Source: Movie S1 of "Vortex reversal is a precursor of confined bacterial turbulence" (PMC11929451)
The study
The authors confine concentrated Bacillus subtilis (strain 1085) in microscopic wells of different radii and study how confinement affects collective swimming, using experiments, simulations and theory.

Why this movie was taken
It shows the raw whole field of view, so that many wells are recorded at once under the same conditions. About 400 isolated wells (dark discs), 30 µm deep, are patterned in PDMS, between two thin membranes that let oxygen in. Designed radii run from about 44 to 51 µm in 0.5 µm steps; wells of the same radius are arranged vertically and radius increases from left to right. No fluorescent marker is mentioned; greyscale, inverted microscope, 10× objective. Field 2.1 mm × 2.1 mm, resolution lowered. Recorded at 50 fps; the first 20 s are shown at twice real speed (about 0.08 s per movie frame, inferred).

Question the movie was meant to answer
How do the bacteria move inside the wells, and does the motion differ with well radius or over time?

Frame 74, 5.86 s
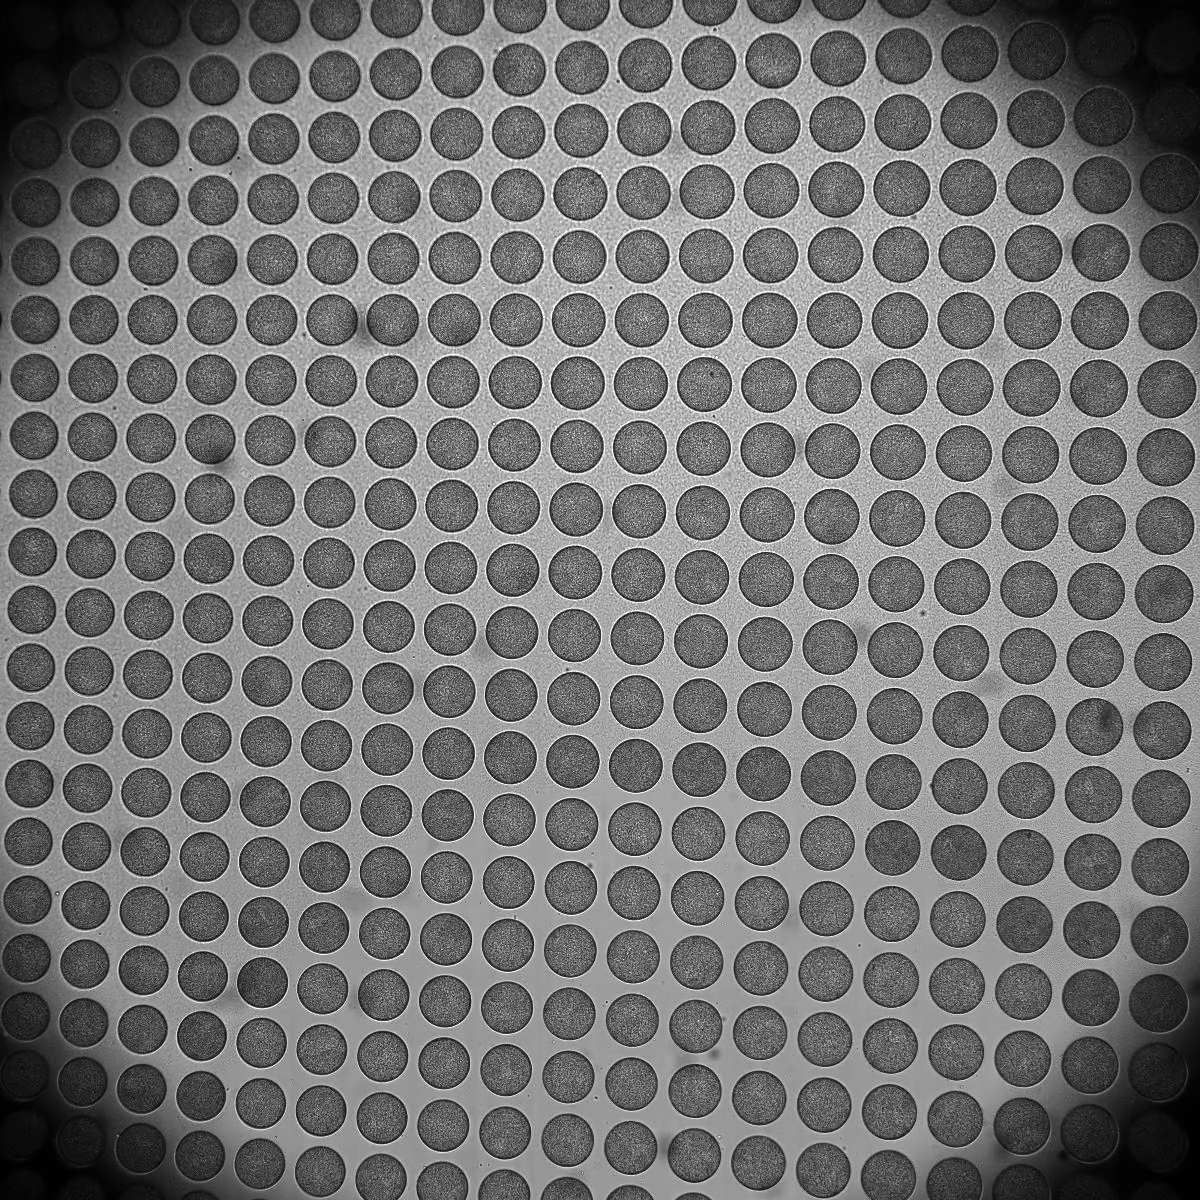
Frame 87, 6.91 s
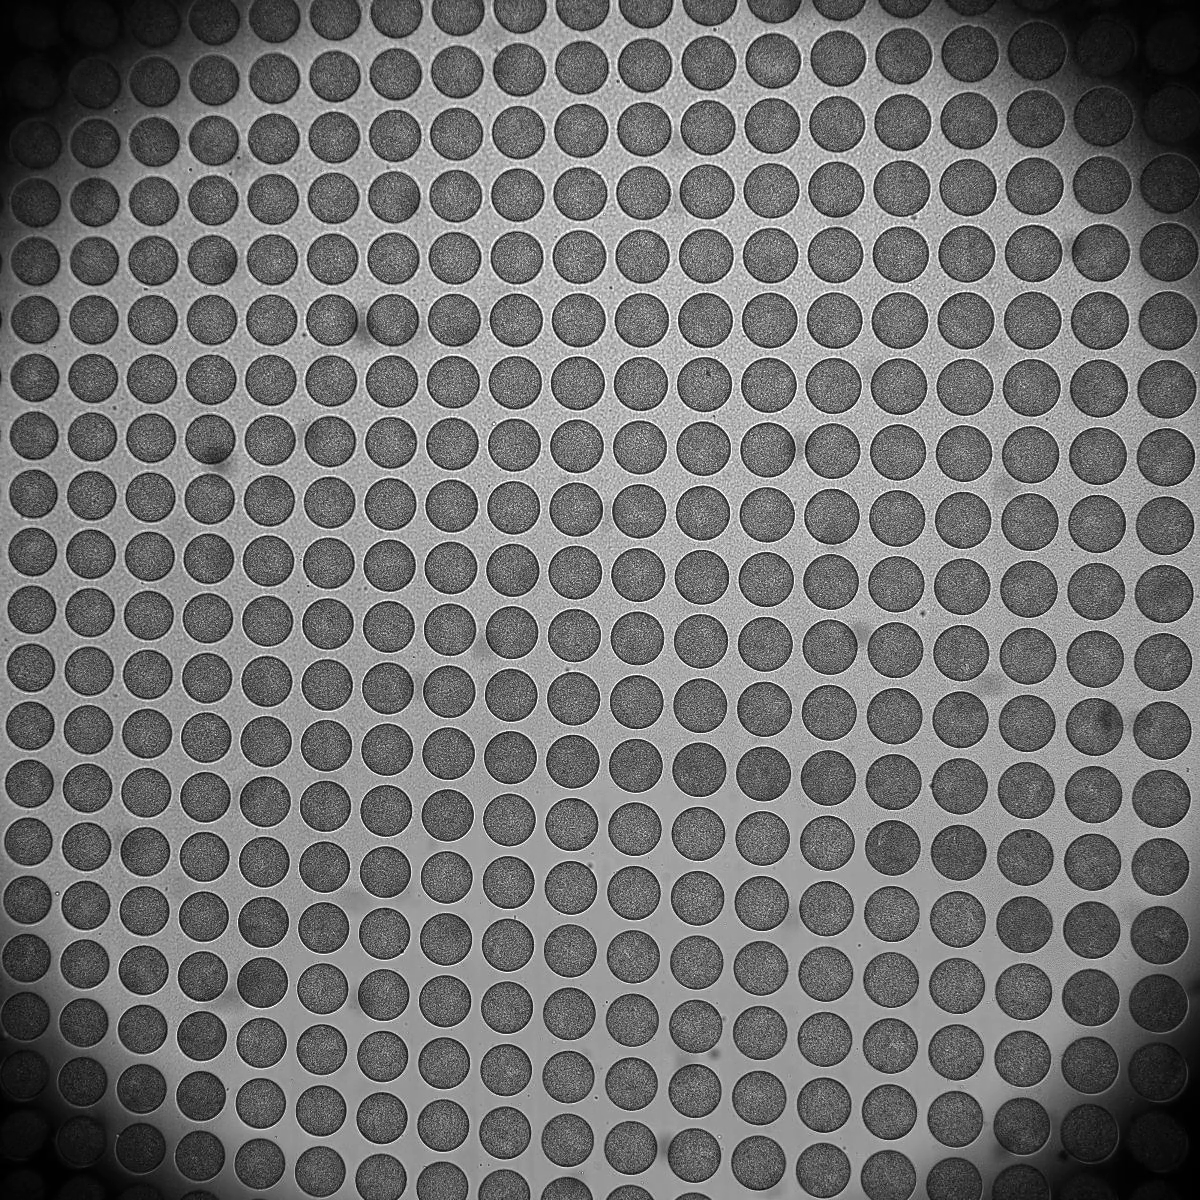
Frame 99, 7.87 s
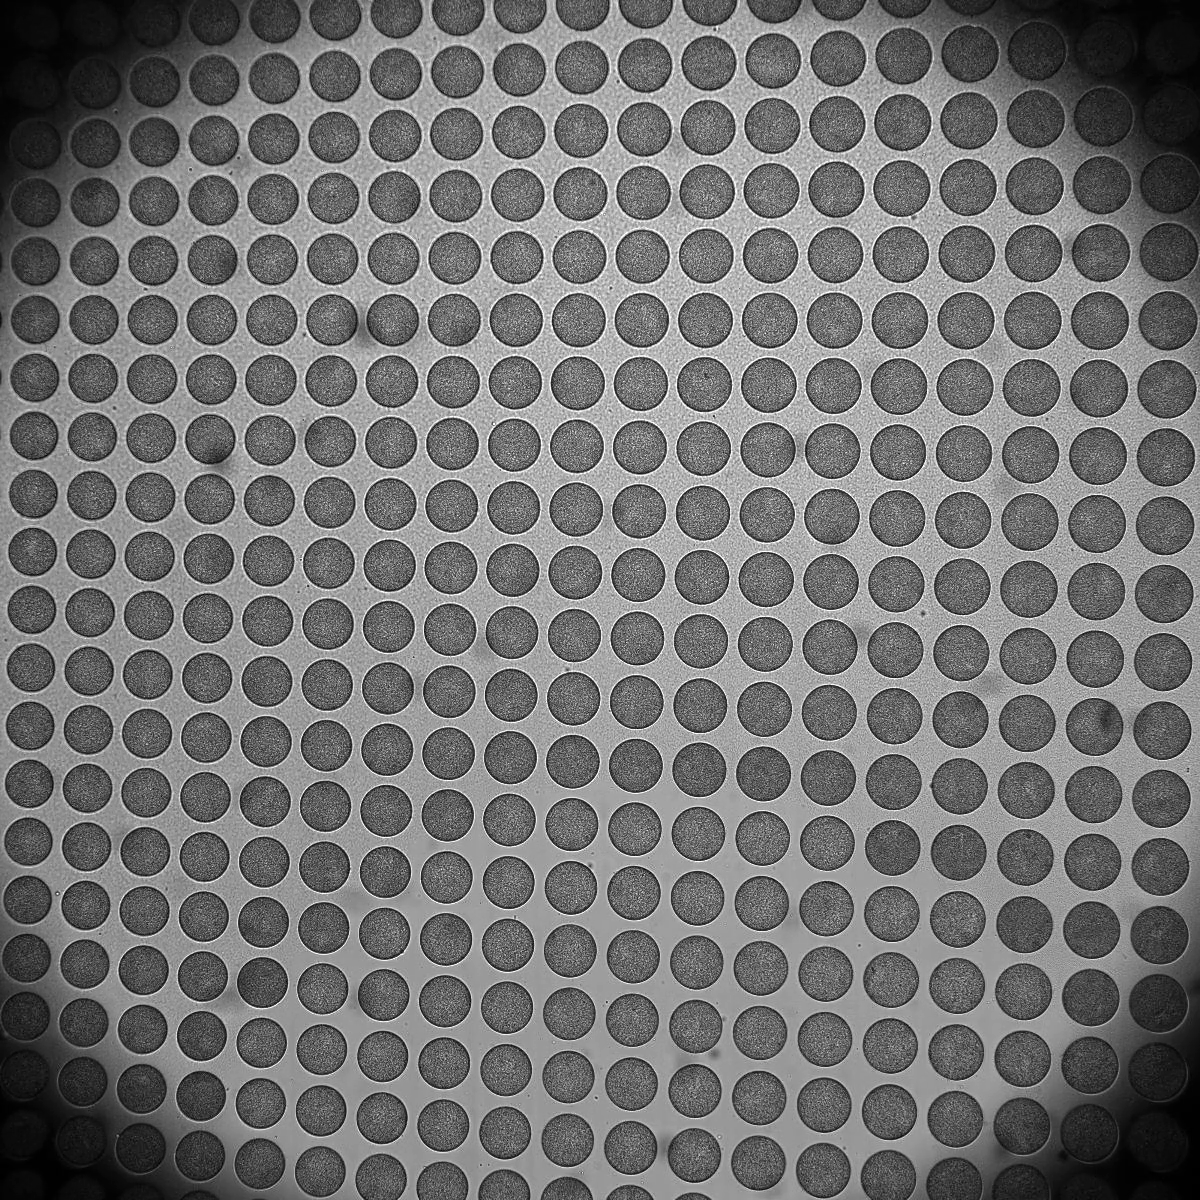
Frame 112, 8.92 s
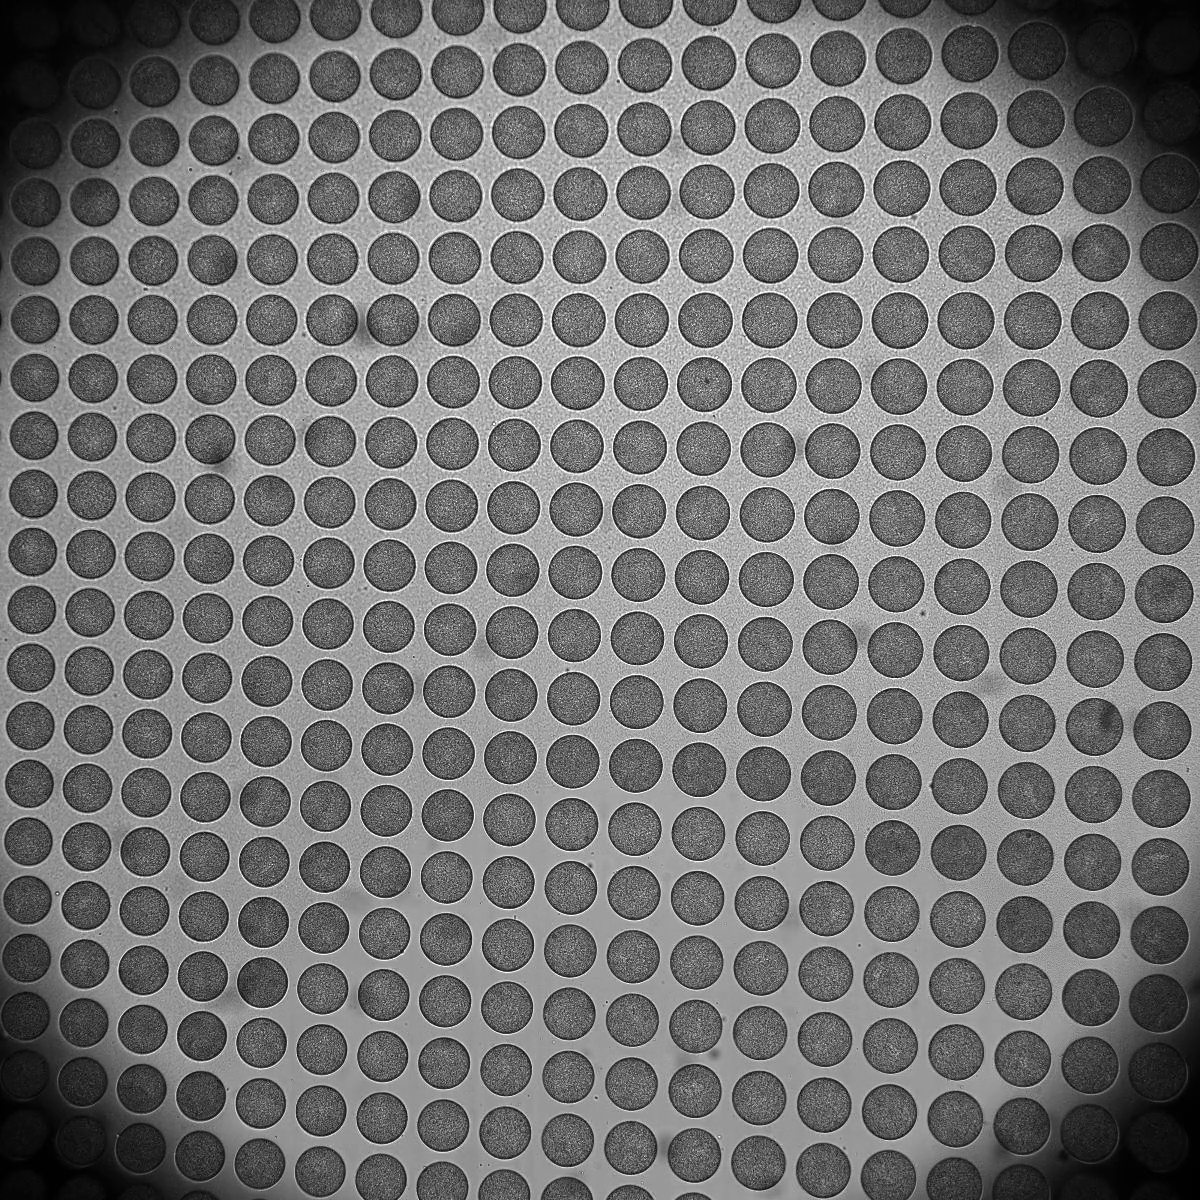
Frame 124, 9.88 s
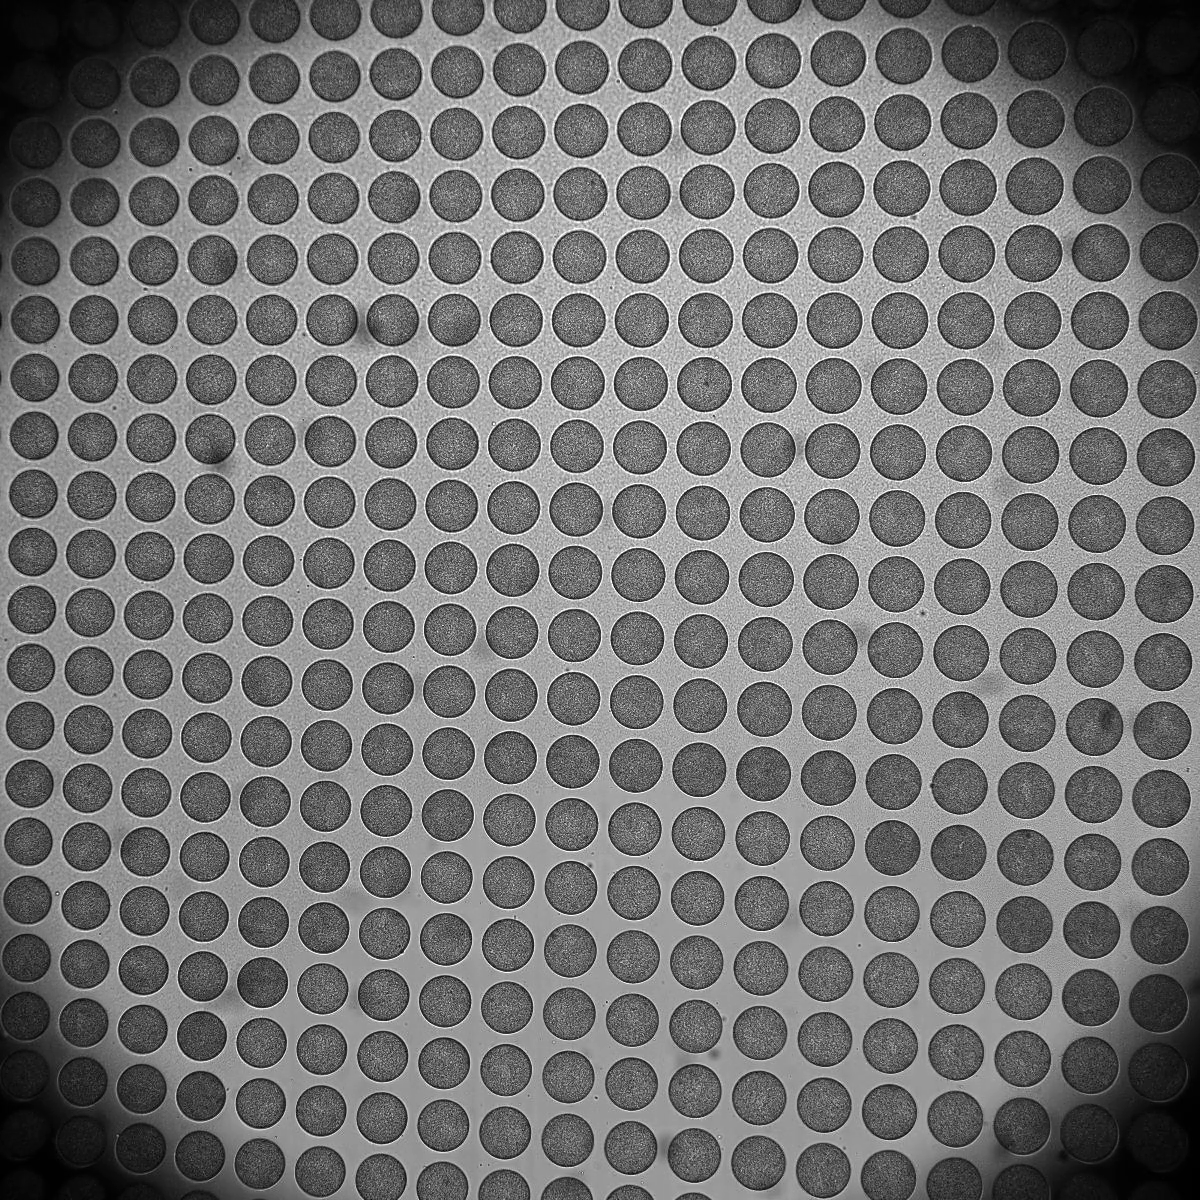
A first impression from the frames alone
Vortex reversal passes through opposed swirls, without a stop in swimming. The speck travels counterclockwise until about 7 s, moves almost straight inward to the centre, crosses it, and later leaves clockwise. The frame-to-frame grain measurements in the notes give opposite streaming in the two halves for about 3–4 s, with net rotation changing sign near 8 s while local speed stays near its usual value. The cells therefore seem to exchange one circular order for another by way of a multi-swirl state. Each swimmer need not turn around and swimming need not pause. A pair of swirls is the simplest reading, but four swirls, or a state that moves between two and four, cannot be excluded at this resolution. The number matters because it indicates which flow mode competes with the single vortex.

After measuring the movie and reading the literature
Bacterial whirlpool reverses through two opposed swirls
In one tiny well, a drifting dark speck and the moving cell texture show a bacterial whirlpool changing direction by way of two opposed swirls, a route the source paper already reports, although the large-scale flow does weaken on the way.

A dense drop of Bacillus subtilis in a small round well can turn as one body. The first reader proposed that one well reversed through opposed swirls, without a stop in swimming. The reversal and the swirls are there; 'without a stop' is only partly tested.

What fails or is missing: single cells are not resolved, and the grain-memory test has no non-motile control; it is slightly higher at the crossing, as modest slowing would give. In 24 aligned reversals coherent energy falls by about a third. In this well it is ordinary at 8.4 s but drops to 0.105 at 11.6 s. No captioned reversal movie could be tested cleanly (0 of 5).

What is seen: a dark speck moves counterclockwise to about 7.5 s, goes from 12.5 px inward to 1 px by 10.6 s, leaves on the other side and runs clockwise. With the speck masked, net rotation crosses zero near 8.5 s. The opposed-pair mode is 0.108 at 7.3 s and 0.053 at 8.2 s (null 95% 0.014) while the single vortex vanishes. The estimator recovers synthetic single, pair and quadruple flows, and the pair stands at every mask size. The speck follows the pair's central stream within 25° only at 7.7-8.2 s. A quadruple at 10.6 s is likely but mask-dependent: 0.066 masked, 0.021 unmasked.

Does it generalise within the movie? Of 208 wells, 28 change sign, 37 events. The pair is above null in 27 of 37 and larger than the quadruple in 26 of 37; the quadruple is above null in 18. But the pair exceeds the well's own mean in only 20 of 37, and 6 show neither. So the pair is usually present when the vortex vanishes; it does not as a rule surge. Numbers vary with threshold. A movie that looks like the stable vortex has no sign change in 150 s, yet contains pair content, so pair power alone is not specific to reversal.

The source paper is about this phenomenon: opposed vortices near zero spin (Fig. 1F), simulated pair crossing (Fig. 3B,C), three-mode theory (Fig. 4E), a reversing well at 48.0 µm (Fig. S6). I did not test that mechanism. One detail matters: the speck well lies outside the rectangle the authors analysed (Fig. S1); some outside regions leaked, biasing rotation clockwise. This well's leakage is unknown.

What remains new is small: a tracer illustration and counts at 37 crossings. Confirmed, partly supported, already reported.

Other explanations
1) Uniform slowing and restart. For: speck slows; coherent energy down a third on average and to 0.105 at 11.6 s; slightly longer grain memory. Against: P1 is high as P0 vanishes; energy at 8.4 s ordinary. About 7% as whole explanation; partial loss of coherent flow is real.
2) Single off-centre vortex throughout. For: such vortices carry n=1, as in other4. Against: net rotation is about zero with P1 0.03-0.09, then opposite. About 4%.
3) Speck moves for another reason (depth, sinking). For: still for 4 s while grain rotates; direction mismatch outside 7.7-8.2 s. Against: agrees at the crossing, turns clockwise with the grain. About 12% for part of its path; it does not affect the masked grain result.
4) Quadruple at the sign change. For: a check n2 at 7.1 s; P2 above null in 18 of 37 events. Against: calibrated P2 about 0 until 8.2 s. About 12%.
5) Leakage. The well lies outside the region the authors analysed, some regions leaked and biased rotation clockwise. It could favour the later clockwise vortex; whether this well leaked is untested. About 20% that it contributes.
6) Drift, repeats, compression: about 2%.

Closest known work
PMC11929451 (opened): same data, same phenomenon, same proposed route; it uses full-resolution PIV, simulation and theory. Left over: a tracer track in a well they did not analyse, and counts of mode content at 37 sign changes. PMC6203773 (passages): B. subtilis vortices among pillars flip spin at random, modelled as noise-driven switching; open lattice, no pair route in passages read. PMC5095218 (passages): rotation oscillations of dense semen in a ring, tentatively higher azimuthal modes; different organism and geometry. Refs. 33, 34 (viscoelastic, density-gradient reversal) known only through the source text.

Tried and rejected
Peak-picking PIV: locked to zero. Half-by-half energy in a check: unstable, unused. Unmasked modes of a check for the speck well: replaced by a check. Claim that speck and pair stream agree through 7.3-8.2 s: withdrawn, 7.3 s is about 50° off. Claim that the pair surges at every reversal: rejected (20 of 37 above own-well mean). 'No loss of local speed': rejected as general. Sign-change count depends on threshold: 60 events in 44 wells (0.2), 37 in 28 (0.25), 21 in 17 (0.3); spin noise SD 0.089, so 0.25 is about 2.8 SD and some events may be noise. The 208 wells include regions the authors excluded for leakage; reversal fraction by radius (8-19%) is therefore not a test of their radius dependence. Captioned identity of sm02, sm04, sm07, sm10, sm01 not trusted. The paper was opened before the mode analysis, so that was not blind.

